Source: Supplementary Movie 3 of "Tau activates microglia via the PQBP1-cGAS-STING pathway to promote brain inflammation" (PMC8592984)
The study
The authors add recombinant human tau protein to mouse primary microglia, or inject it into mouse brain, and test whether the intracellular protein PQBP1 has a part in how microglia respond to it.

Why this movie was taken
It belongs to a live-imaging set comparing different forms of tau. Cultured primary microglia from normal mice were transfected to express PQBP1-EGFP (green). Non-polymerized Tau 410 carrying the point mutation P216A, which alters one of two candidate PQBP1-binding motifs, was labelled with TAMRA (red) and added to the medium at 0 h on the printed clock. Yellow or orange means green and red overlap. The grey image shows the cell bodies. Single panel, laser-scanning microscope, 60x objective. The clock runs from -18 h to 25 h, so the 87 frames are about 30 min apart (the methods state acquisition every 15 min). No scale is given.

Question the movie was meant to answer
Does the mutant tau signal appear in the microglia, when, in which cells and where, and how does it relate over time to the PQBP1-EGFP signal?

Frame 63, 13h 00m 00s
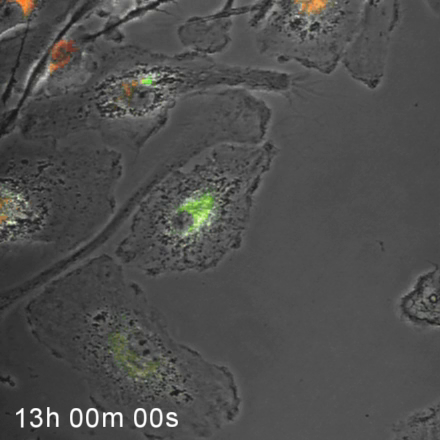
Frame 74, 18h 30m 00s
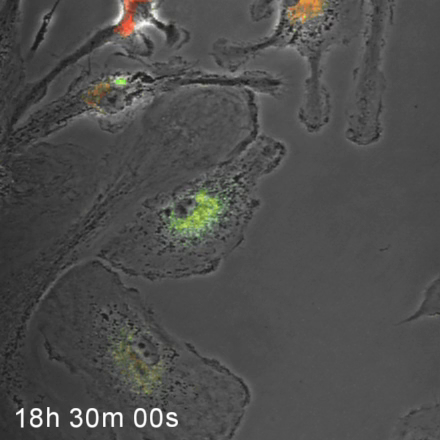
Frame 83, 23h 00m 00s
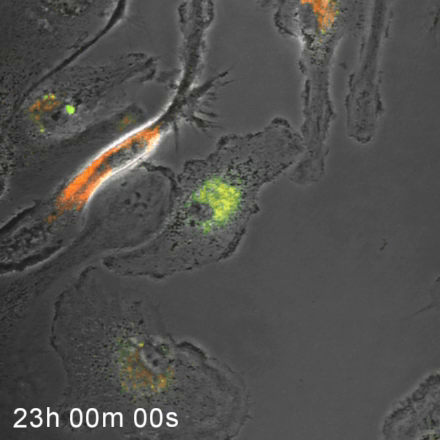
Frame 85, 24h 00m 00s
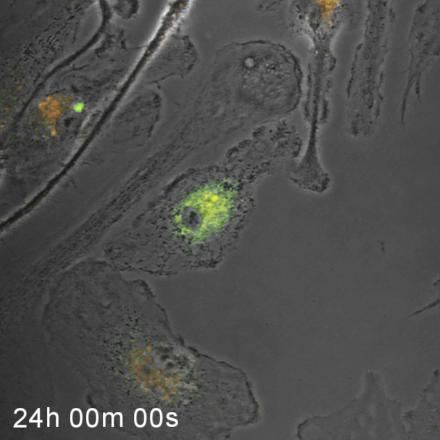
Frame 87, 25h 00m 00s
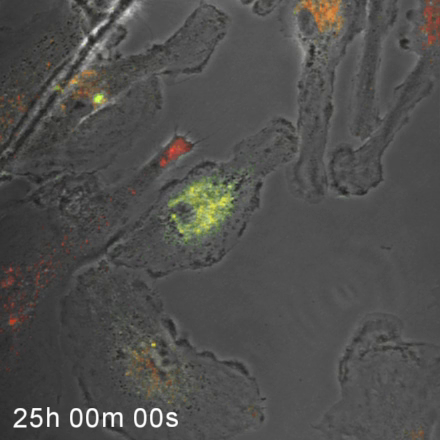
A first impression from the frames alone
Long-lived PQBP1-EGFP focus stays apart from the tau cluster for hours yet slowly gains TAMRA. The focus remains a single bright object as the cell migrates and changes shape. It is tau-poor at 11-12 h while tau grains lie beside the nucleus, often on the other side of it. By the earlier measurements its TAMRA share then rises to over half of its EGFP signal at 22-23 h and 0.7-0.8 at 25 h. An ordinary degradative lysosome should mix with tau sooner, so this may be an isolated late compartment or an aggregate that slowly captures tau. The altered motif would make late capture especially informative, but the movie cannot show binding.

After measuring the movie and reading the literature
One PQBP1 spot holds less tau than surroundings
In one cultured microglia cell, a compact spot of PQBP1-EGFP stayed poorer in tau colour, relative to its green, than the rest of its cell from 9 to 25 hours, and slowly gained tau colour, but it had already carried tau colour at 2 to 8 hours, so its gain is not a first, late capture.

This rests on one focus in one cell, and the tests that would name it (z-stacks, organelle markers, unclipped channels, a wild-type tau focus followed equally) cannot be run here.

The first reader saw a bright PQBP1-EGFP spot that stayed apart from the tau cluster and slowly took up tau. The spot and its late gain are real in the display values. It is found in all 29 frames from 11 to 25 h, and core red climbs from 12-19 to 83-104 by 20.5-24 h. The red lies on the spot and not around it until the last two frames. Bleaching and visible bleed-through are not the cause. Relative to its green, the spot is tau-poorer than the rest of its cell in 32 of 32 scorable frames from 9 h. Green is clipped from about 13.5 h, so late ratios are upper bounds.

'Late capture' does not survive going back in time. At 2-3.5 h, as a larger rounded body shrinking to a spot, it already has red 12-31, when the two neighbouring cells have essentially none. Red peaks at 5.5 and 8 h and falls to 7-42 at 9-12 h. The reader started in that trough. This early red is not first in the field, since the top cell reddens by 1.5-2 h, and it exceeds the rest of its own cell only until 4 h (5 of 5 frames, then 2 of 9). Passing grains and focus may explain part of the swing.

Two measurements pull in opposite directions. Against my reading that the spot simply shares the general rise, its ratio grows 3.7-fold from the trough, against 1.1-1.9 elsewhere; from 13.5-14.5 h, 1.75 against 1.2-1.5. Against a special tau-excluding class, a compact spot in the lower-left cell was tau-rich at 11-12.5 h, ratio 0.68-0.79, and a round green disc there at 1-1.5 h had no red at all.

The authors report delayed merging for this mutant, from 8 h, and show the central cell yellowing in Fig. 2c; they show PQBP1/tau granules only in fixed cells. P216A weakens binding about seven-fold. They do not follow this spot. Ligand-trapping aggresomes and shrinking macropinosomes, in minutes, are the nearest kinds.

I infer an ordinary PQBP1-rich body loading late (45%); an isolated compartment or aggregate remains a serious rival (30%). Cause, binding and any effect of the mutation are untested.

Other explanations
1) Isolated compartment or aggregate/aggresome slowly capturing or exchanging tau, the first reader's idea: about 30%. For: below its cell's ratio in 32 of 32 frames after 9 h, larger gain than neighbours, red coincident with green, long-lived EGFP although EGFP dims in acid (established knowledge). Against: red already at 2-8 h; a second focus was tau-rich at 11-12.5 h. 2) Phagosome with engulfed green, tau-coated debris: about 12%. For: rounded phase-bordered onset at 2-3 h with red and green coincident (correlation 0.91-0.96 at 3-3.5 h). Against: no engulfment seen; EGFP should dim in an acid lysosome. 3) Early red and trough produced by passing tau grains or focal plane: about 10% as the main cause. For: red lies to one side at frames 47, 49 and 51 (0.8-1.1 px), and frame 48 is defocused. Against: tight coincidence at 3-3.5 and 8 h. 4) Bleaching, bleed-through or autofluorescence as whole cause: under 3%. A red acquisition-gain change is not excluded; background stayed 0.

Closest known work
Nearest: PMC8592984 (source, opened): same delayed merging of P216A tau with PQBP1-EGFP and PQBP1/tau granules in fixed cells. Left as new: one focus followed for 23 h, its tau-poor ratio against its own cell after 9 h, its early red and its larger late gain. PMC1090566 (opened passages): cohesive phase-dense EB1-GFP aggresomes that trap normal ligands; same kind as the aggregate rival, different protein and no added cargo. PMC9203271 (opened passages): macrophage macropinosomes shrink to about 20% of volume between 5 and 15 min; similar shrinking, far faster, no PQBP1 or tau. PMC13053939 (opened passages): tau uptake in human microglia, fibrils in damaged vesicles; no PQBP1 focus. PMC10624656 (title and abstract only): lipofuscin-like autofluorescence in microglia; here red is absent before tau.

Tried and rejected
The first tracker jumped to the top cell; its numbers were discarded and positions were re-seeded from peak lists. Rejected as whole causes: tau out of focus nearby, EGFP bleaching, green-to-red bleed-through, repeated frames. My first claim that the late gain merely mirrors the field was tested and narrowed, because the focus gained more than three comparators. The claim that such bodies need tau is not supported: the lower-left cell has a round green disc at 1-1.5 h with red 0. A pre-tau precursor in the focus cell could not be followed. Spot detection in Movies 1 and 2 gave no trackable equivalent.

